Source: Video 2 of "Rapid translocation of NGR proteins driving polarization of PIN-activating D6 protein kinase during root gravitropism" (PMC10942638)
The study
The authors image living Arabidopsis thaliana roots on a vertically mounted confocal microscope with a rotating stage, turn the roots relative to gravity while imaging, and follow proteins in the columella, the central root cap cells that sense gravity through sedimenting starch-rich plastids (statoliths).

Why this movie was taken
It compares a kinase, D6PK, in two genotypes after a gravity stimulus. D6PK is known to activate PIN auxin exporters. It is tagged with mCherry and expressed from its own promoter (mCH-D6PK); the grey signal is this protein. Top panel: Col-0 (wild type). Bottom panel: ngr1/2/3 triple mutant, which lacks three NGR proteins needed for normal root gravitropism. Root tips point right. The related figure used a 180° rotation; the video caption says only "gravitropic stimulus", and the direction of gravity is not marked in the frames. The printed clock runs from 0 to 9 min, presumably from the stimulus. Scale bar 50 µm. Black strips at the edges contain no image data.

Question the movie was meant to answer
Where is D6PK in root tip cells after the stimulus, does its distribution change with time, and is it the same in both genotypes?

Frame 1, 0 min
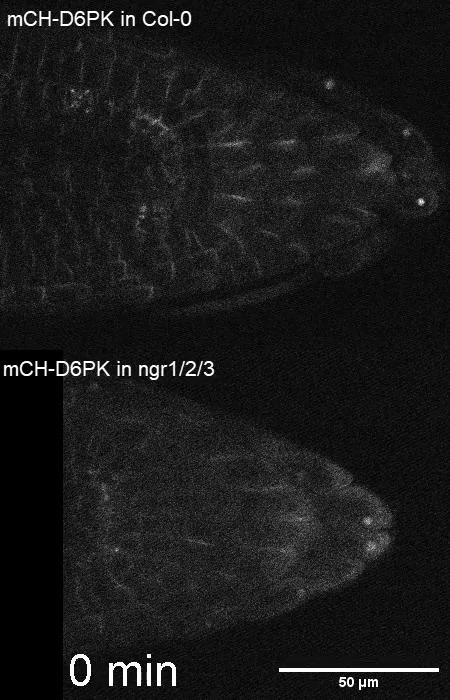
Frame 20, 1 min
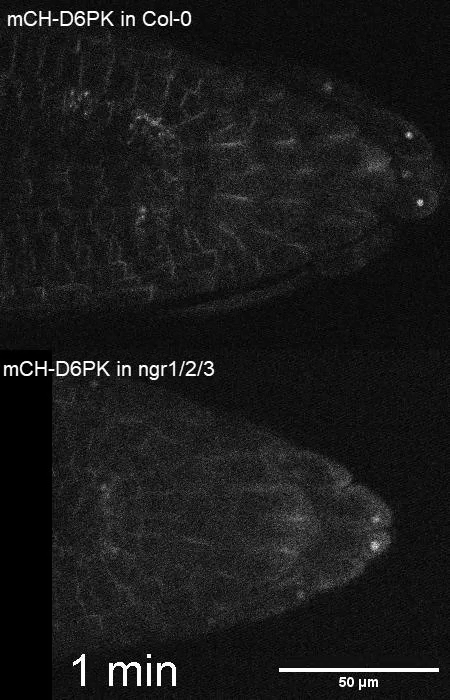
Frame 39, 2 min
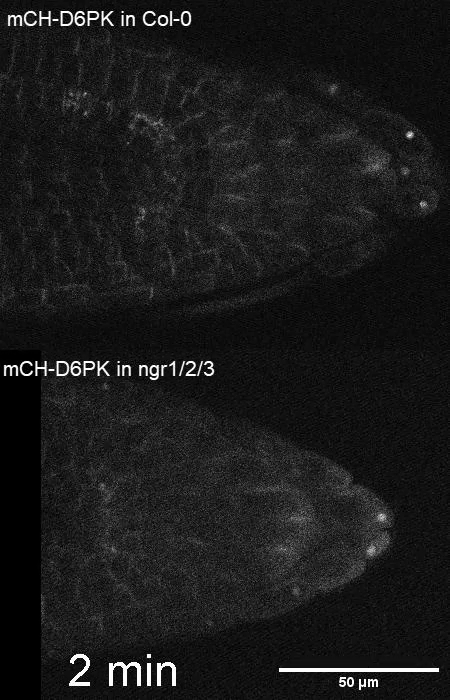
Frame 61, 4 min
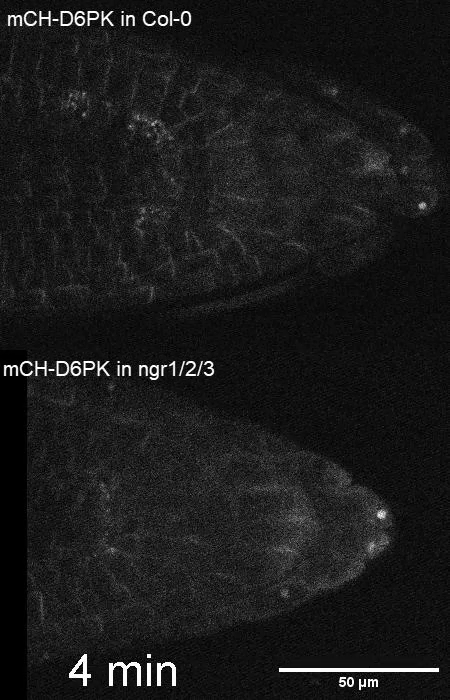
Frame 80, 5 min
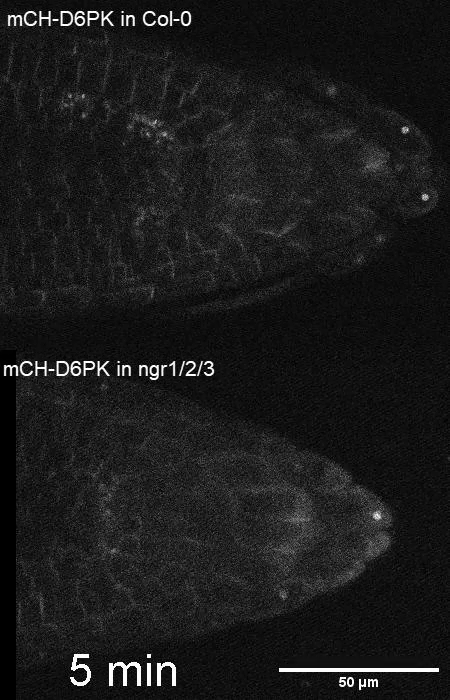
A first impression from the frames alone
D6PK leaves both flanks of the columella before any new side is chosen. Seen: streaks on both flanks and in the centre fade steadily from the first minute and are weakest near 4 min, including most of those on the flank that later gains D6PK; diffuse signal does not fall, and meristem transverse ends keep their D6PK. A simple handover from the old to the new lower membrane would spare the new side. Inference: a cell-wide release step, a reset, comes before repolarisation. Other work reports fast pH and calcium changes in gravistimulated columella cells, and D6PK binds membranes partly through charged lipids, so a change in ions or lipids could release it everywhere at once. Loss of an NGR-dependent anchor when statoliths lift off is the main alternative. Handling or the start of laser exposure could also trigger release.

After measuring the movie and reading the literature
D6PK leaves old lower side before reaching new
After a root is flipped, the kinase D6PK drains within a few minutes from the upper edge of the gravity-sensing tissue, its former lower side, and builds up on the new lower edge later; that new edge held almost none at first, so the movie gives no evidence of a whole-cell reset.

The test a whole-cell reset needs, loss of D6PK from a new lower side that already held some, cannot be made here: that side starts near the noise floor in 4 of 4 flips. What can be shown is an order of events, in two wild-type roots.

In a columella cell lying on its side, D6PK is thought to sit mainly on the lower long wall (Fig. 4B). The first reader saw wild-type streaks fade on both flanks and in the centre before a new side was marked. Fading is real in 6 of 6 upper, central and third-wall segments; upper-flank contrast fell from about 35 to 6-12 by 3-4.5 min, against a blank range of -2.5 to 2.4. Diffuse signal rose slightly and meristem, tier 3 and root cap kept their structure.

The flank claim does not hold. The fading lower streaks lie on an internal wall. The outer lower wall segments that later gain D6PK, one of them marked by the authors as the new bottom membrane, began near zero and rose (2 of 2). Neighbouring level walls may belong to root cap cells and are not used.

Video 3 shows the order again in 3 of 3 flips of one root: the top flank is at half by about 3 min, the bottom at half its gain by about 6-8 min. Streaks stay bright during unrotated imaging at 10-14 min and fade anew only after the next flip, so exposure alone does not explain it.

Why do central walls fade and return? Probably because two cells share each wall. In Video 2, 2 of 2 third-wall streaks return 4-6 um away. But in Video 3 only 4 of 7 walls shift; 3 do not. Release and return at one membrane therefore remains possible. Other points against a clean picture: slight early rise of the new side at 2-4 min, uneven timing between walls, small dips near the noise floor at two new sites, and a fall in 1 of 4 mutant streaks.

Best reading: delayed handover from old to new side. Its cause is untested here; statolith and NGR departure is likely, since the paper reports NGR1 leaving the top first and D6PK translocation needing NGRs. Handling is not excluded without a 360-degree control.

Fig. 4B already pictures this order in one cell; Fig. 4D plots only the bottom membrane, and the text does not discuss the D6PK loss. What remains new is a small measurement: old-flank loss leads new-flank gain in 4 of 4 flips.

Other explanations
1. Cell-wide release or reset by pH, calcium or lipid charge (the reader's). For: an interval with little D6PK on either flank; same-spot recovery in 3 of 7 Video 3 walls is compatible; polybasic regions aid D6PK binding. Against: its stated evidence, loss on the side that later gains, is absent (2 of 2 segments in Video 2, 3 of 3 flips in Video 3 start near floor); loss is not synchronous. Not excluded, as the new side had no pool to lose. Probability 0.15.
2. Handling at the flip. No 360-degree control. Against: 3 of 4 mutant streaks stay; the proximal one falls. 0.05 as sole cause.
3. Exposure or bleaching. Against: diffuse mean does not fall; streaks stay bright in the unrotated plateau and fade anew after flip 2. 0.02.
4. Streaks leaving the optical section. Against: other structures in the plane remain sharp and it recurs at 3 of 3 flips in Video 3; no z-stack. 0.04.
5. Sliding along the membrane rather than release through cytoplasm. No travelling streak noticed and diffuse signal rises slightly, but not measured properly; a route within the handover, 0.1.

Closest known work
Nearest opened: PMC10942638 (source). Same: Fig. 4B pictures the D6PK loss-then-gain in one cell, and the text states this order for NGR1. Left as new: only the measurement of old-flank D6PK loss and its lead over the gain, 4 of 4 flips in two roots.
PMC10881395 (opened in passages): D6PK moves rapidly to and from the membrane via GNOM trafficking; S-acylation and PDK1-dependent phosphorylation. No columella or gravity time course in the passages returned.
PMC6941992 (abstract only): LZY recruits RLD polarly in gravity signalling; no D6PK there.
PMC6035267 (abstract only): PID/WAG-related mutants, not D6PK mutants, alter PIN3 polarity switches.
PMC6065396 (abstract opening only): statocyte calcium rises at onset and removal of gravity; bears on the ionic rival.
Six searches gave no other D6PK study in gravistimulated columella.

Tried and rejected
Perpendicular streak shift to tell apposed membranes apart: static walls shift as much. Level F1/F2a as proof that the new side is spared: withdrawn, possibly root cap membranes. Displaced patches as general proof of handover: narrowed after Video 3 gave 4 of 7. C1 trace of a check dropped, since the line misses the sloping streak; checks used. Exposure and focus rejected as main causes. Missing tests: 360-degree rotation, z-stack, membrane marker, statolith/NGR or ion co-imaging.

